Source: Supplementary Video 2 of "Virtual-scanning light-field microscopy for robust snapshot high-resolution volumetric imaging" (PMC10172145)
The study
The authors develop virtual-scanning light-field microscopy (VsLFM), in which a neural network processes single light-field camera snapshots before 3D reconstruction. They compare it with ordinary light-field microscopy (LFM) and with scanning light-field microscopy (sLFM), which physically shifts the image in a 3 × 3 pattern over nine camera frames.

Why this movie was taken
It compares the three methods on a live, multicellular sample. A zebrafish embryo was injected with Tspan4a-EGFP mRNA in one cell at the 16-cell stage, to label membranes (shown in white). It was mounted in agarose and imaged at about 27 °C with a ×63/1.4 NA oil objective, at 3 volumes per second. The movie opens with a title card, "Angular measurements" (light-field views from different angles). The last frame shows boxed 3D renderings of the same region: LFM left, VsLFM middle, sLFM right. Scale bars there 10 µm; play speed ×120; printed clock ends at 1800 s. The layout of the frames in between was not checked.

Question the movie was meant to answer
How do the labelled membranes look and change over time in the embryo, and how do the three methods compare in showing them?

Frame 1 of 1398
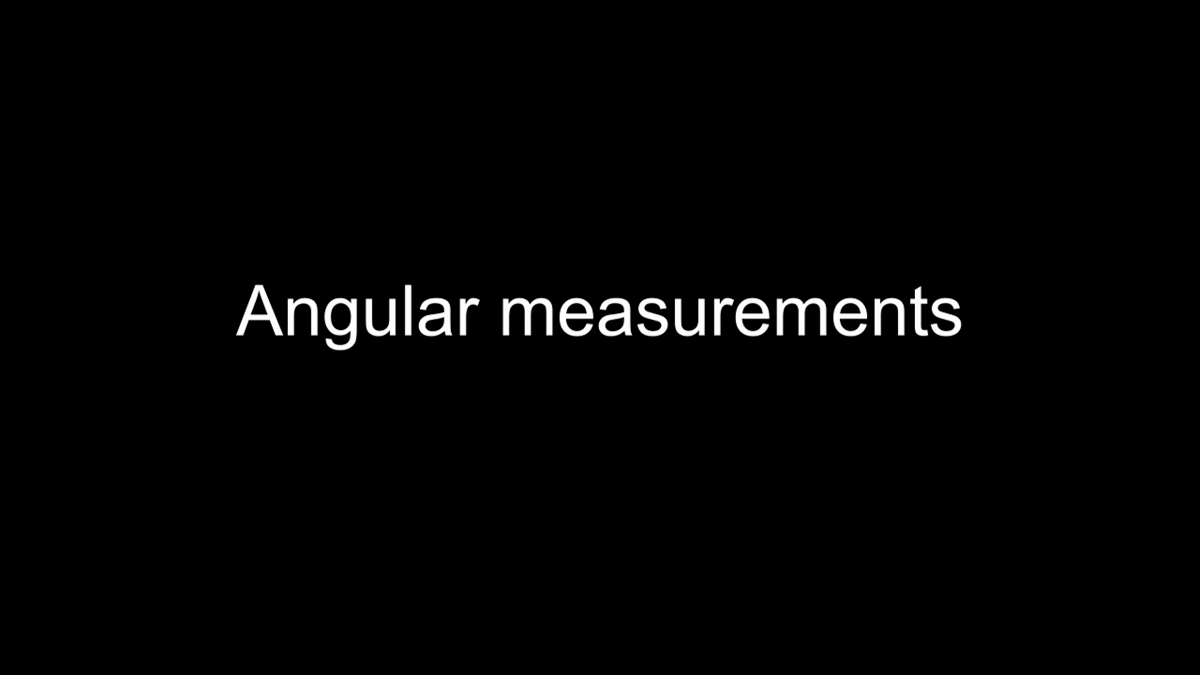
The system is a living zebrafish embryo in which only some cells carry a membrane label. Tspan4a is a tetraspanin, a protein that crosses the membrane four times and gathers with cholesterol and partner proteins into microdomains. Because its EGFP-tagged mRNA went into one blastomere at the 16-cell stage, that cell's descendants should translate it and insert it into their plasma membrane and internal vesicles. Unlabelled neighbours stay dark, so a labelled cell's edges and thin protrusions can stand out even in crowded tissue.

In other work, embryonic cells extend and retract filopodia, blebs and lamellipodia as actin pushes and myosin contracts the cortex. Migrating cells leave retraction fibres behind, and Tspan4 concentrates in the migrasomes that swell on them; in zebrafish gastrulae these carry signalling ligands. The movie may show such structures, but the stage filmed is not stated. Over about 30 minutes it will test how labelled membranes reshape, and which changes each method resolves. Membrane that moves during sLFM's nine-frame scan could be distorted, whereas VsLFM works from single snapshots.

This opening frame is only the title "Angular measurements", so it shows no cells, and the embryo's starting state remains unknown.

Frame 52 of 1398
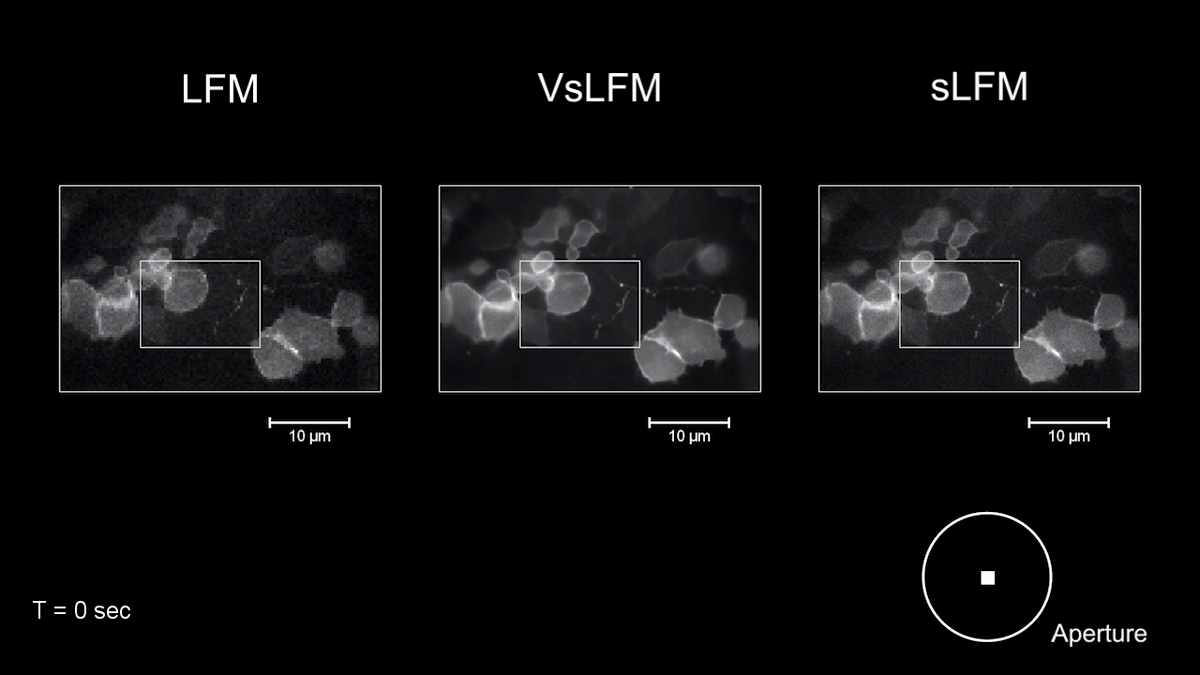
At the clock's zero, the embryo shows the mosaic expected from injecting one blastomere: Tspan4a-EGFP outlines clusters and scattered single cells, while the dark space between them is probably filled with unlabelled cells or fluid. Where two labelled cells press together, their contact is brighter than their free edges. Two apposed membranes seen edge-on would explain this, though tetraspanin enrichment at adhesions could add to it. One cell in the lower pair has a spiky free edge, suggesting short actin-based protrusions or retraction fibres. Small round bodies beside the upper-left cluster could be blebs, fragments or cells at other depths, since a single angular view superimposes depths.

Thin, beaded threads cross the dark space. They could be retraction fibres carrying migrasomes or long filopodia; one still image cannot decide. VsLFM and sLFM show them more continuously, whereas LFM breaks them into grainy dots. No biological time has passed yet, so motion remains untested.

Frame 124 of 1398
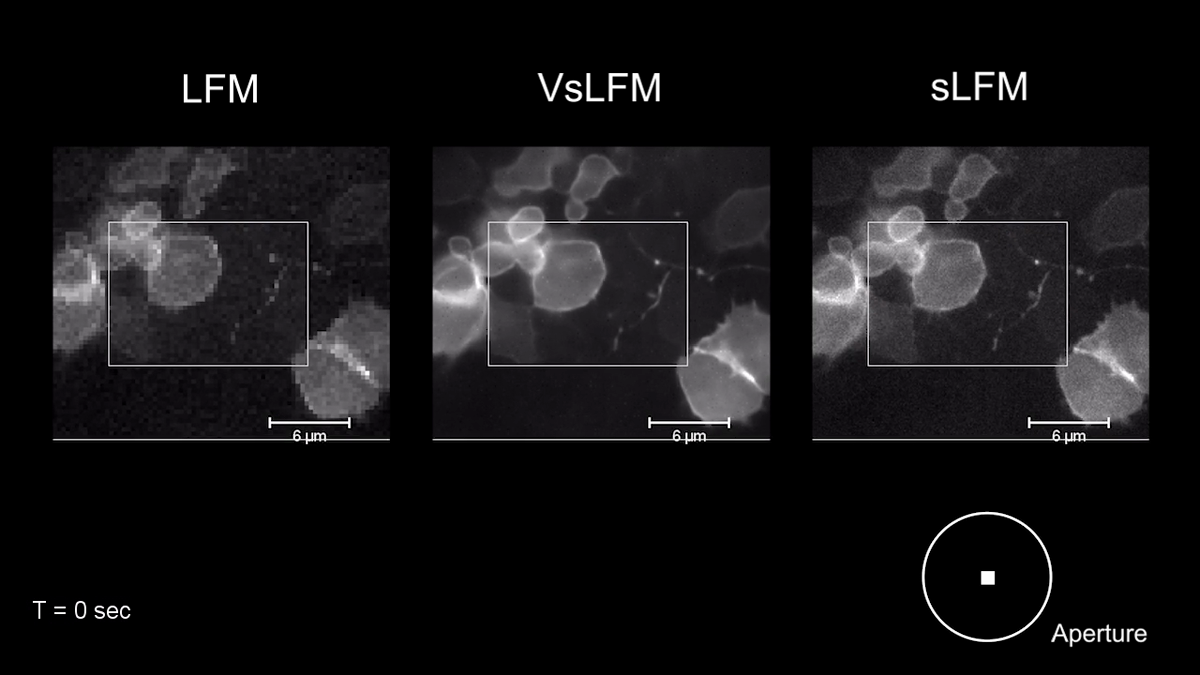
The embryo has not changed: the clock still reads zero and the cells keep the same shapes, contacts and neighbours, so their apparent growth is only magnification.

The closer look makes the thin threads clearer. One is a kinked strand about 7 µm long with a short side spur, and neither end visibly joins a labelled cell body. The other carries discrete bright beads, roughly half a micrometre across or less, near the lower end of migrasome sizes reported elsewhere. Branching and beads along a strand suit retraction fibres left by a migrating cell, but thin filopodia connected out of this view remain possible. Persistence or retraction over time should help separate them.

A faint, straight-edged patch below the central cell is probably a weakly labelled or out-of-focus cell, so the dark space is not all fluid. VsLFM and sLFM agree on the strand's kink and spur, supporting them as real membrane; LFM reduces it to separate blocks.

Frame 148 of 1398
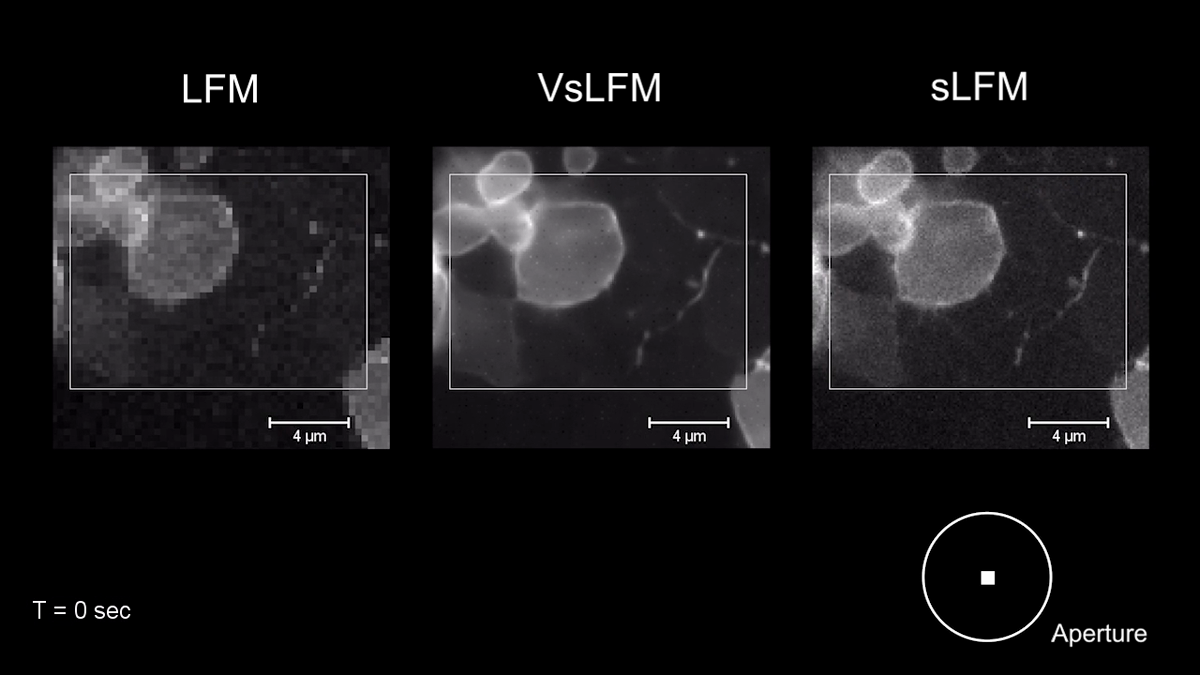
The embryo is still held at time zero, so no cell has moved or grown, and the closer view adds only detail about its resting state.

The central labelled cell is faceted, with flat sides meeting at a corner on its side facing the threads. A free cell under cortical tension would tend to round up, so unlabelled neighbours are probably pressing against it, which weakens the idea that the dark space is mainly fluid. Very fine bristles seem to project from its lower edge, clearest in sLFM; they could be short filopodia, but are near the noise.

By the printed bar this cell is only about 5 µm across, small for an early zebrafish embryonic cell. It may be only partly in view, or the bar may be miscalibrated, so my earlier strand and bead sizes are provisional.

The kinked strand's upper end lies close to the beaded thread without visibly joining it, so a shared origin is possible but unproven.

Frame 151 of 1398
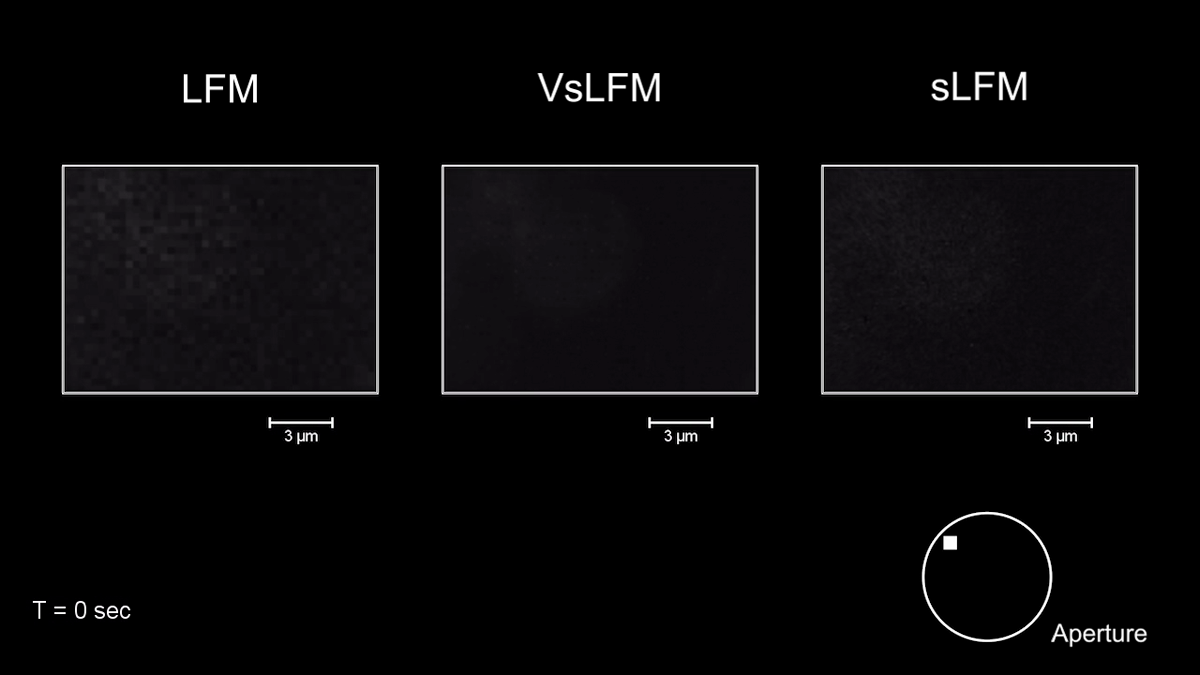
The embryo itself has not changed. The clock still reads zero, so the near-loss of Tspan4a-EGFP signal cannot mean that the cells bleached, degraded the protein or moved away. The selected view has shifted from the centre to the edge of the aperture, where steeply angled light from the sample is probably collected poorly, though a display fade could add to the dimming.

The central cell is still there as a very faint disc in VsLFM, at about the same place and width (roughly 5 µm), and its brighter neighbours leave a haze in LFM and sLFM. The threads and beads fall below detection, as expected for structures holding so little labelled membrane, so their absence here is not retraction.

If brighter oblique views follow, structures at different depths should shift relative to one another, which could test whether the kinked strand and the beaded thread lie in one plane.

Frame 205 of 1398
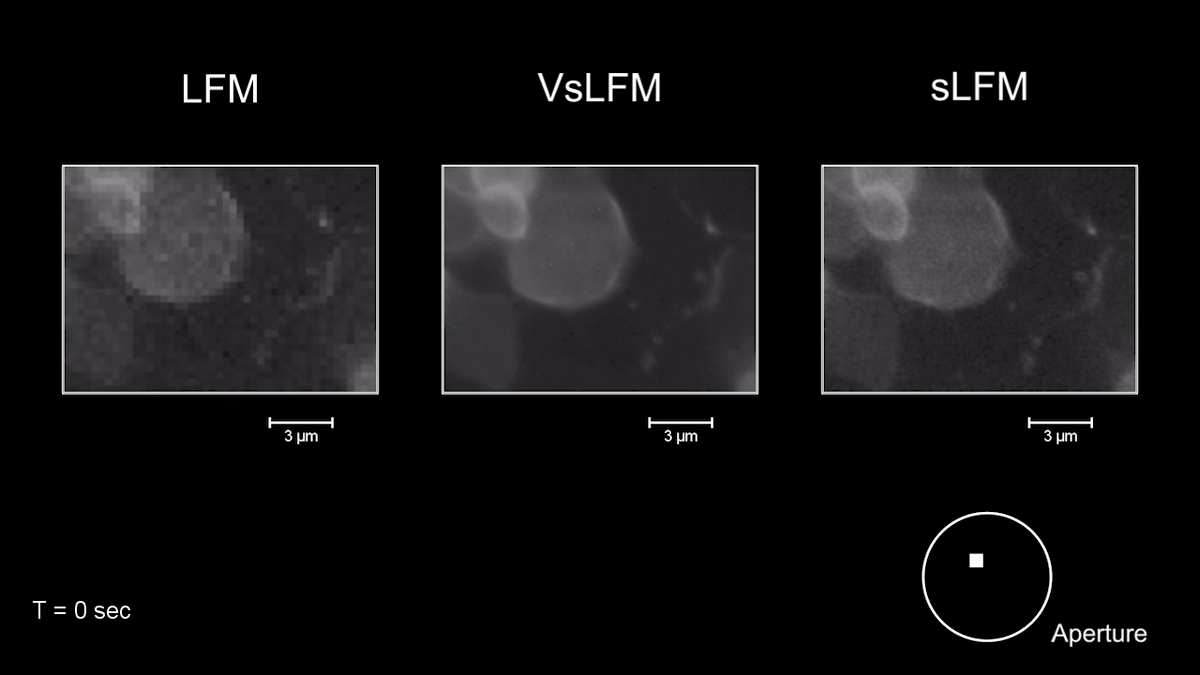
The embryo is still at time zero, so the return of Tspan4a-EGFP signal is the same membrane seen at less steep angles, confirming that the earlier dimming was not bleaching or protein loss.

The central cell's lower side now looks smoothly curved, with only a slight corner on its right flank. That softens my earlier case that neighbours press it into facets: cortical tension may round most of its surface. Its rim outshines its interior, as expected for plasma membrane seen edge-on; the interior haze probably combines membrane above and below with internal vesicles.

A small, bright-rimmed body overlaps this cell's upper left side, and the overlap is less evident from the opposite side of the aperture. It therefore probably lies at another depth, perhaps as a bleb or part of a neighbouring cell.

The bead and kinked strand reappear, with a rounded swelling beside the strand in VsLFM and sLFM. This suits a migrasome-like structure, but the views do not settle whether bead and strand share a plane.

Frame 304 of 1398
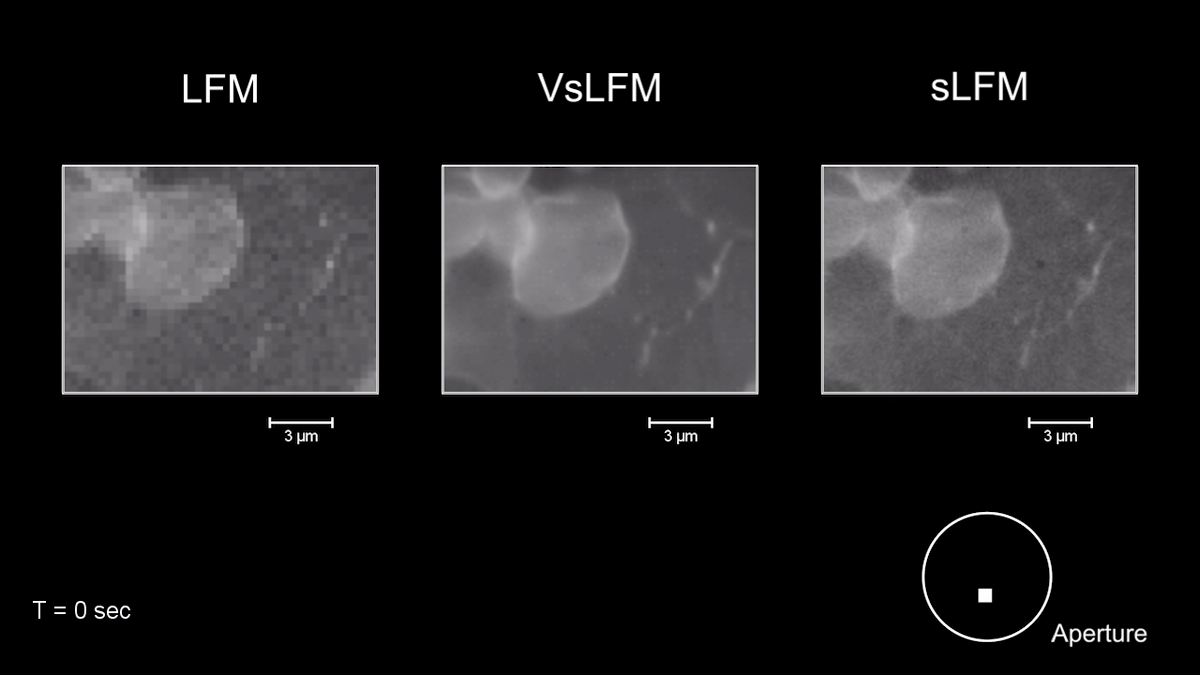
The embryo is still at time zero, so these shifts come from the viewing angle and report depth rather than movement. The small bright-rimmed body moves off the central cell by about 1 µm while that cell's lower edge shifts slightly the other way. They therefore lie at different depths, so the body is not pressed into the cell at the spot where they seemed to overlap.

The bead and kinked strand keep nearly the same spacing, suggesting similar depths, which makes a shared origin more plausible. Near the aperture centre, the strand sharpens and lines up with spots and a short lower segment, probably one beaded process. That suits a retraction fibre, though a beaded filopodium remains possible. The rounded body stays beside the strand, as an attached migrasome would.

The central cell's flat top and right-hand corner reappear, so I was too quick to soften the case for neighbours shaping it. Its rise in brightness is shared by the background and does not indicate more Tspan4a-EGFP.

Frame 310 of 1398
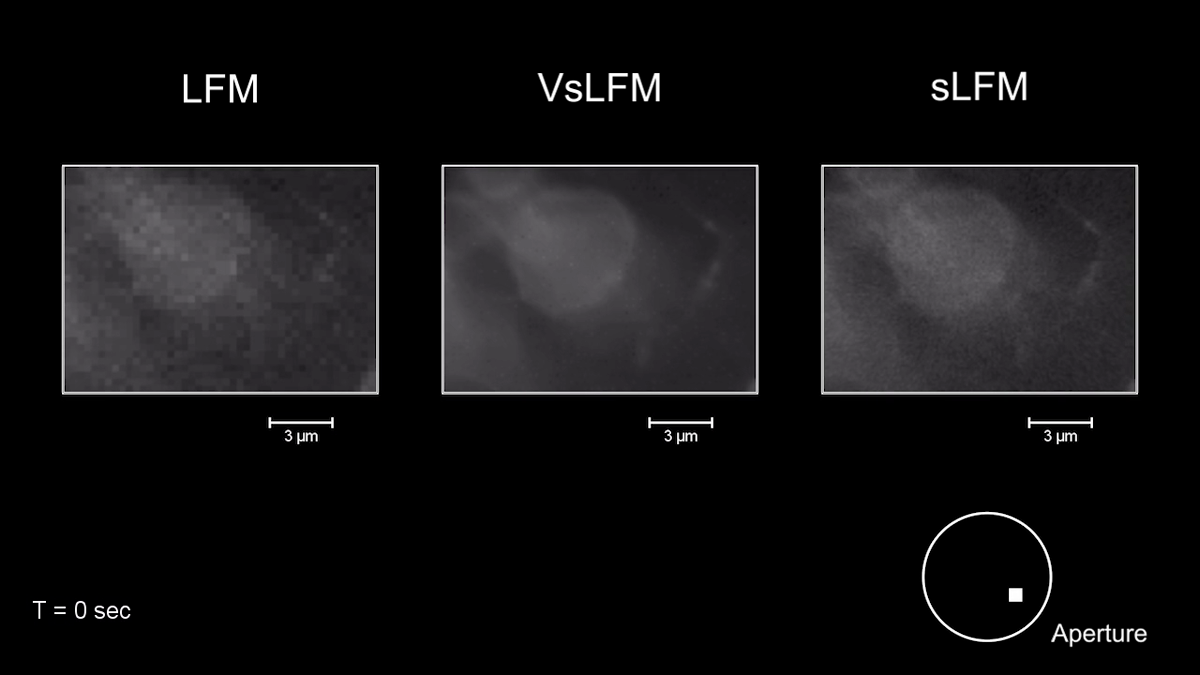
The embryo remains at time zero, so the fading again reports steeper, dimmer views rather than loss of Tspan4a-EGFP. The changing angle does revise how the membranes are arranged.

As the view tilts, the central cell's bright left border opens into a lens-shaped overlap about 1.5 µm wide with its labelled neighbour. The two cells therefore partly lie above one another, and some brightness I credited to apposed membranes comes from superposition; they may still touch. The central cell now has a rounder outline without a clear corner, so a flattened side may show only from certain directions, although blur at this angle could also hide it.

The upper thread, bead and kinked strand now line up as one bent process, most continuous in VsLFM. This strengthens the case for a shared origin, but chance alignment in projection is not excluded. The lower segment separates into spots, so its connection is less secure. A beaded retraction fibre or filopodium fits equally well without movement.

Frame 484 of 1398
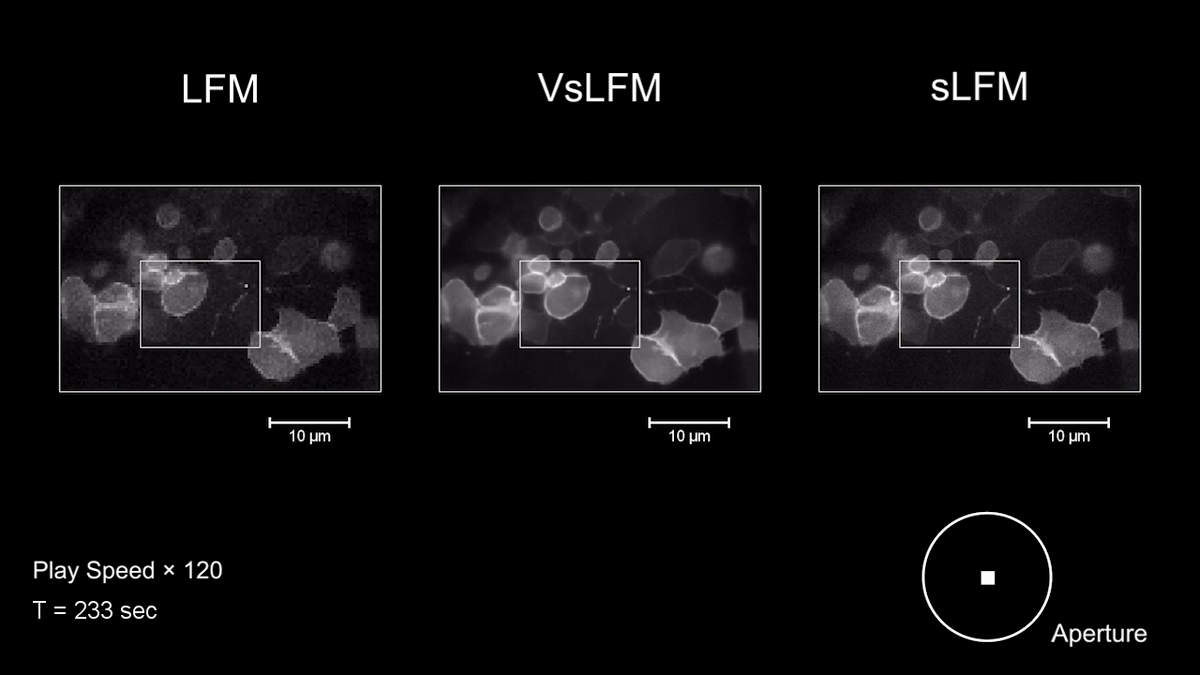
The embryo now changes in real time: over 233 s at a fixed viewing angle, labelled cells reshape and move while their broad neighbourhoods persist. The central cell narrows toward its lower end, but its flat top and upper corner remain, so that side is probably still held by neighbours or by an anchored contact. The lobed body beside it shrinks to a bright knob by about 75 s, and by about 145 s a larger bright body lies over the cell's upper-left side, next to a separate oval cell. Above, one small cell goes from teardrop to bean to oval while drifting nearly 4 µm by the printed bar toward the threads, which could be active migration or being carried by surrounding cells.

The contacts within the left and lower groups stay bright, suggesting stable adhesion, while the spiky cell's upper edge becomes more concave.

The bead and threads also persist, but the kinked strand straightens and its upper end now almost reaches the bead. Survival for four minutes favours anchored retraction fibres over briefly exploring filopodia, though long-lived filopodia remain possible. Tension from moving cells could straighten it. VsLFM and sLFM agree on these changes; LFM shows the cell shapes but fragments the strand.

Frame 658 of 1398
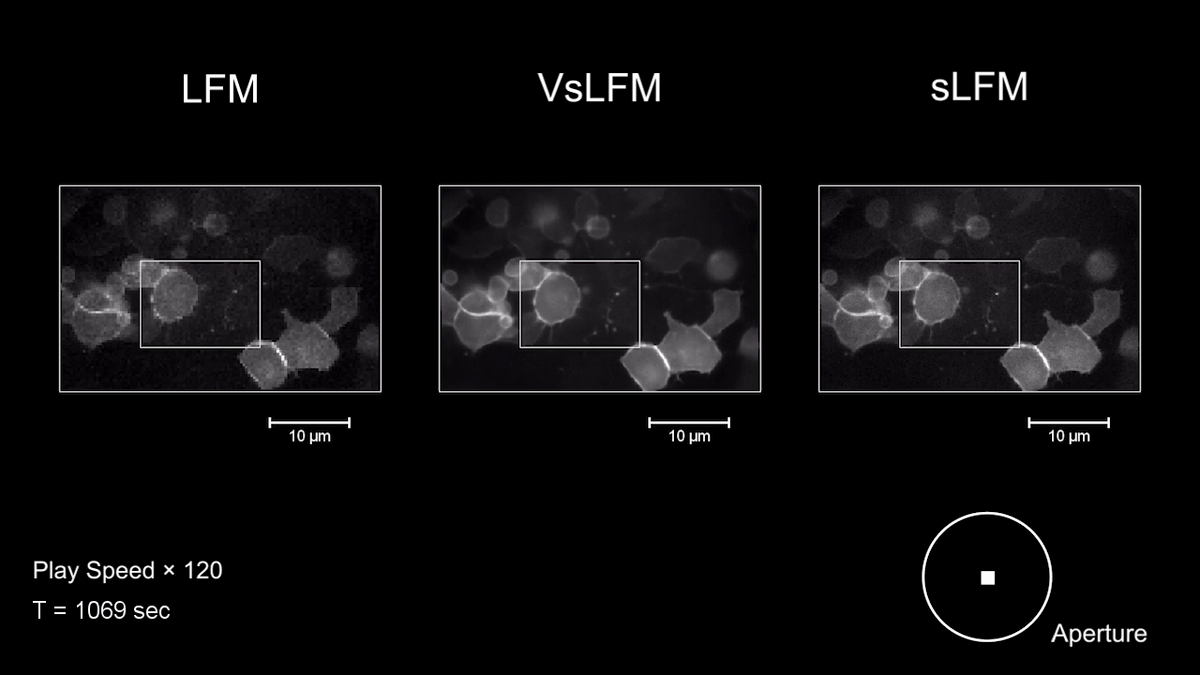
Over these 14 minutes the labelled cells exchange partners. The oval cell beside the central cell slides away from it between about 300 and 720 s and settles against the left group, while another labelled cell takes its place at the central cell's upper-left side. Adhesions between these cells are therefore being made and broken, not only reshaped. In the lower pair, the ragged boundary becomes a smooth, curved contact by 377 s, and the lower-left cell narrows. Actomyosin tension on a maturing junction could do this, though a boundary tilting edge-on would look similar. The spiky cell raises a blunt projection on its upper edge by about 650 s, while its contact with the right-hand cell fades.

The central cell keeps its upper corner until about 507 s, then rounds, with tiny rim projections. Relaxed neighbour pressure or rising cortical tension could explain this; no division is visible.

The kinked strand shortens, bends and falls into dots by about 500 s, with a short curved piece visible again near 1010 s. The thread toward the right-hand cell instead stays largely continuous, so breakage is local. The bright bead shifts little. A retraction fibre breaking down and leaving migrasome-like vesicles would fit, as would a broken process of another kind. The dots show in VsLFM and sLFM but are faint in LFM. The small upper cell moves back away from the threads, so its drift was not sustained migration.

